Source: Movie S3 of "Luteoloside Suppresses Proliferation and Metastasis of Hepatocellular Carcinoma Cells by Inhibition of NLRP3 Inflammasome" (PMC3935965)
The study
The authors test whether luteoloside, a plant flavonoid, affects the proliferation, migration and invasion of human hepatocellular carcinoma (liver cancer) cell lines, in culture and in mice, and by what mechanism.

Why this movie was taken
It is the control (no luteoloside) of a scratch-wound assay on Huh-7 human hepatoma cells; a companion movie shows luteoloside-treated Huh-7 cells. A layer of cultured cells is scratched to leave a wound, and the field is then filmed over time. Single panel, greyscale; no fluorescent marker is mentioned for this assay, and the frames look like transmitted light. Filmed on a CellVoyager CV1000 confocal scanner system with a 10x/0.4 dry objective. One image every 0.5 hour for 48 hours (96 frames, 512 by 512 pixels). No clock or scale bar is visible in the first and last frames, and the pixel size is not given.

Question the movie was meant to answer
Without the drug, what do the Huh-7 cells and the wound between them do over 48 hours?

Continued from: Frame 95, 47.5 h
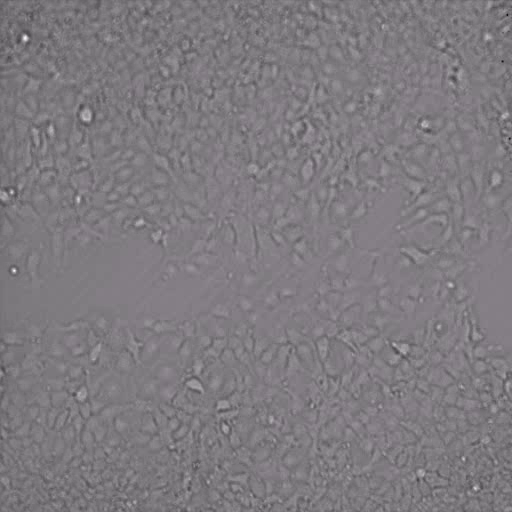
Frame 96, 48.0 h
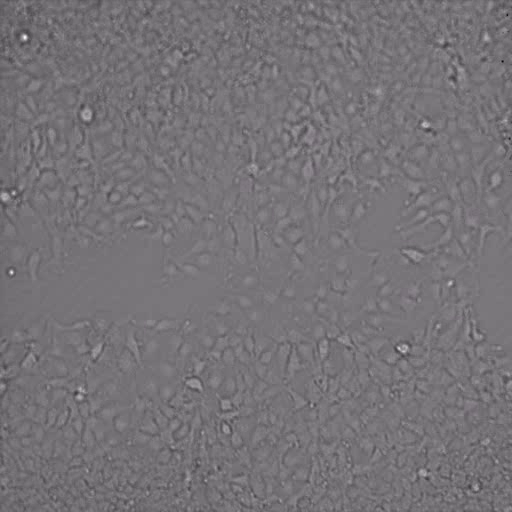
Huh-7 cells keep rounding and re-spreading at the end of the movie, while neither front clearly advances. In the second sheet, the bright, angular cell several rows behind the front has become compact, round and highly refractile within half an hour, so mitotic rounding now looks likelier than simple contraction, although its uneven interior also leaves early blebbing possible. The brightened cell elsewhere deep in that sheet now appears as two small, close bodies, which fits cytokinesis; death would look similar, and no re-spreading can follow here. The contracted cell beside the tongue has dulled and flattened, supporting brief retraction, while the bright cell bordering the pocket at the second bridge has contracted further.

Along one open pocket, second-sheet border cells lie stretched along the margin, probably under tension or spreading sideways. Behind them, the long-stationary star-shaped cell has drawn out over the last hour into a spindle directed toward the wound, so its poor polarity was not permanent. The persistently round cell is unchanged.

At 48 h, untreated cells have closed most of the wound, roughly 85% of the starting gap, with pockets still open on both sides of the narrow bridge. How much division contributes to closure cannot be separated here from migration.

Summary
Untreated Huh-7 cells close a scratch wound by advancing from both sides as largely cohesive sheets. Border cells with free space ahead flatten, elongate and protrude, probably through actin-driven lamellipodia, while neighbours and followers move up with them. In MDCK sheets, followers build up traction behind future leaders and pull on them (PMC6110746); no force or junction is visible here.

The margins barely moved in the first 1.5 h and had begun advancing by 4 h. A tongue of leaders projected from one sheet by 10.1 h, then lost prominence as its flanks advanced; a broad front bulged ahead in the other sheet by 13.6 h and led it thereafter. By 27.3 h the gap was a little under half its starting area. By 45.5 h the fronts nearly met, and from about 47 h they looked continuous at two narrow places. Open pockets remained at 48 h.

Throughout, cells at the edge and deeper in rounded, paired and re-flattened, indicating probable divisions. Some other bright cells fragmented or stayed round, suggesting death or arrest.

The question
Without the drug, Huh-7 cells migrate into the wound from both sides and close most of it, roughly 85% of the starting gap, in 48 h. The movie answers this clearly at the level of the sheets: the frames at 0, 10.1, 27.3 and 45.5 h show progressive narrowing, and 48 h shows cellular bridges with pockets still open.

It answers the mechanism only partly. Rounding, pairing and re-spreading, best seen around 0.5–4 h, 36.9–38.9 h and 40.9–41.9 h, support division, but its share of closure cannot be separated from migration. Without a scale, speed cannot be given in micrometres. This control alone says nothing about luteoloside, and it does not test invasion.

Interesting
First, the sheets stay crowded behind their fronts while covering more than twice their starting area in the field. Division, inflow from outside and cell spreading could all supply this. The expansion is clear, its source is not. Nuclear labelling and tracking, with and without a division block, would separate them.

Second, leaders divide without leaving the front. At the tongue, a contracted leader was split by a dark line at 41.4 h and was two flat edge cells by 41.9 h; a similar change at 20.7–21.2 h lacked the intermediate step. Daughters may inherit the leader's role. Confidence is good for the division and low for the inheritance. Labelled histones and membranes at minute intervals would test it.

Third, star-shaped cells protrude in several directions without gaining ground, perhaps from weak polarity or adhesion. The one at 45.5 h can be followed back to about 29 h: it moved only about a cell length in that time while the margin passed it, then became a spindle pointing toward the wound by 48 h. The spiky cell noted at 27.3 h was a neighbour, not the same cell. That the protrusions fail to pull is a guess. Sparse labelling, with traction force and focal-adhesion imaging, would show whether they do.

